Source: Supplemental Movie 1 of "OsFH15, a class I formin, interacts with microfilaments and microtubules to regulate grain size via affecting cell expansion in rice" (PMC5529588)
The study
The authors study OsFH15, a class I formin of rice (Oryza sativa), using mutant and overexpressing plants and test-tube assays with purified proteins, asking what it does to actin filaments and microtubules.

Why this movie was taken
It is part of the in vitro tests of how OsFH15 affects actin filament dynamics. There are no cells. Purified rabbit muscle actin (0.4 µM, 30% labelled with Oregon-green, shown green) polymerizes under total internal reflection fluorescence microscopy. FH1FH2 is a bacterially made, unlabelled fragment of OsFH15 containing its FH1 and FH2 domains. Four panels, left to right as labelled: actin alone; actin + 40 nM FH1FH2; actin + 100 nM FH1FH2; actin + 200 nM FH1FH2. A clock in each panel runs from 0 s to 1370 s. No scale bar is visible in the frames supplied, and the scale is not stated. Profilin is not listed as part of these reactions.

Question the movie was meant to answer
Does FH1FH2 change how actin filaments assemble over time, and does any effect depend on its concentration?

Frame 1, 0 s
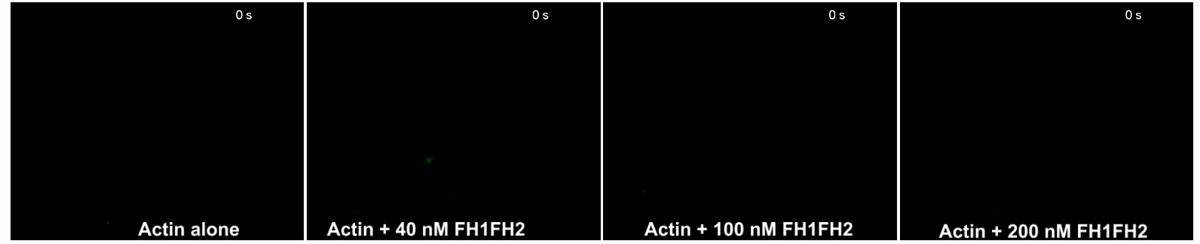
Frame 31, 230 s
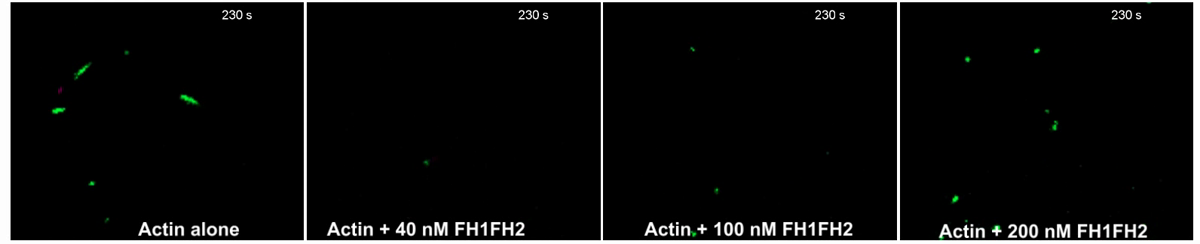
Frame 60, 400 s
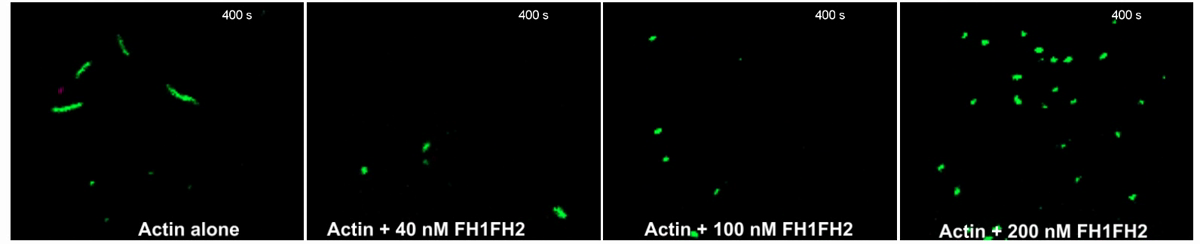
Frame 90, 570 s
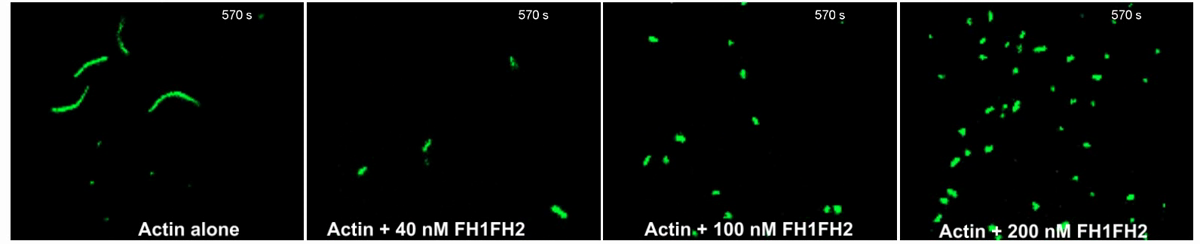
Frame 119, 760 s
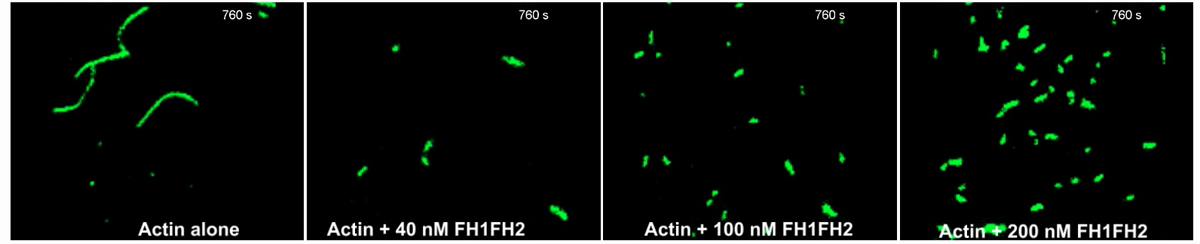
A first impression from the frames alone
The Y is assembled piece by piece at the site of a speck present at 0 s. Seen: the one speck visible at 0 s persists. A second particle appears just above it by 240 s and becomes a rod. A brighter lower piece is present by 700 s, the two form a bent rod by about 820-890 s, and a third arm grows mostly after 970 s. The Y's stem still ends within a few pixels of the original speck, while most of this sparse field is empty. Three filament pieces meeting there by chance seems unlikely. Inference: the speck could be an actin/FH1FH2 aggregate or surface patch that captures or nucleates several filaments, with the arms radiating from it. The notes called the speck an aggregate or capped seed but did not identify it as the origin of the Y. Formins are not known to nucleate branches, so a multivalent aggregate or sticky spot is the simpler reading.

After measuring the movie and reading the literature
The Y is probably two filaments that meet
One Y-shaped actin structure that seems to radiate from an early bright speck is better read as two separately started filaments, one growing from the speck and past its neighbour, and a similar fork forms without formin.

The first reader saw real events but most likely joined them up wrongly. This is one event in one panel, and the decisive tests, labelled formin and an unclipped junction, cannot be run on this file.

At 0 s the 40 nM panel holds a dim speck at (428,160). It stays nearly still for about ten minutes. A second spot appears 13-14 pixels above it at 240 s and grows into a rod. The lower spot lengthens from about 620-660 s, touches the rod at about 740-820 s, and a left arm emerges after about 930 s.

The speck is not the hub. It marks the free foot of the stem, fixed at (424-427,162-165), while the fork lies 10-11 pixels higher. A sticky centre from which the arms radiate would put the fork on the speck.

Two filaments suffice. The lower one, measured from its foot, is 10 pixels long at 799 s, 20 at 933 s and 42 at 1180 s, and the left arm continues the way it was pointing. The rod becomes the right arm.

One measurement goes against this. Growth trebles from 0.020 to 0.059 pixels per second after contact, faster than seven of eight other rods in the panel. Individual rods vary widely, but a third filament starting at the contact remains possible, and I lowered my confidence to about 75%.

The best control is in the same movie. With actin alone, a filament reaches another at 740 s, looks like a fork until about 1050 s, and then emerges on the far side. Three of five early spots in that panel later lie in long filaments, two of them in the two filaments of this fork. Actin-alone panels in both other movies also show forks or clusters. Such a shape therefore needs no formin. Long-lived 0 s specks number only one with FH1FH2 and one without, too few to compare.

Nearness of the two starts is inconclusive: 10-14 random starts give some pair within 15 pixels in 38-62% of simulations, but a chosen start has such a neighbour in only 9-13%. A favourable patch of glass may contribute. What the speck is made of is untested; imaging began when focus was found, so it may be an early filament.

The paper passages found do not discuss specks or forks; Fig 4C-E and Supplemental Fig 7D show unmarked contacts. The nearest opened work studies filament encounters with fascin. Side result: Movie 2's FH1FH2 panel repeats Movie 1's 200 nM recording.

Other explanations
1. A third filament starts at, or is captured at, the contact (by FH1FH2 or otherwise), about 17%. For: left arm first shows at contact; its rate differs from the stem's (0.059 against 0.020 px/s) and exceeds 7 of 8 other rods; FH1FH2 bundles filaments in images at 500 nM (Fig 6H). Against: arm direction continues the lower filament; the actin-alone fork resolved as pass-through; this panel has only 40 nM.
2. Sticky or many-valent speck that nucleates or captures all arms (the reader's idea), about 5%. For: foot within 3 px of the speck; a second start nearby. Against: arms do not meet at the speck, and the rod began separately across a dark gap. 1 of 1 long-lived 0 s specks with FH1FH2 joined a fork and 0 of 1 without, too few to compare.
3. Local patch of coverslip where starts cluster, about 25% as a contribution, compatible with the best explanation. For: a second parallel rod appears beside another at lower right; arms share one apex in Movie 2 actin alone. Against: the placement test cannot tell it from chance.
4. Drift, compression or display artefact alone, about 3%. Fixed foot and separate growth argue against; clipping hides the junction.

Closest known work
Nearest opened: PMC9479110. Same: TIRF of growing filaments or bundles that meet at angles, overlap, and make stable or transient connections. Differs: fascin crosslinker, preformed bundles, no plant formin, no early speck. What is left as new is only this one instance.
PMC3762362 (opened): real Arp2/3 branches shown by labelling the nucleator on the filament side, the kind of test missing here.
PMC6126924 (opened): Arabidopsis class I formin AtFH2 caps and does not nucleate; no Y structures in passages read.
PMC8706662 (opened): rice OsFH3; nothing comparable in passages read.
PMC10216264 (opened): TIRF of actin with crowders, mentions polymer-induced bundling; no fork analysis in passages read.
PMC5529588 (source, opened).
Searches in checks showed no report of this exact case.

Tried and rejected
Drift: rejected, foot fixed. Junction brightness as a test for an aggregate: unusable, clipped. Stem width as a test for two overlapping filaments: no change, 5-8 px, but insensitive. First left-tip trace: followed the wrong tip, replaced. Growth rate as proof of one filament: withdrawn, the rate trebles after contact and exceeds 7 of 8 other rods. Random placement: indecisive; the final field segments into about 15 objects, some split or label-affected, so 10-14 starts were tried. Movie 2's FH1FH2 panel as a replicate: same recording.

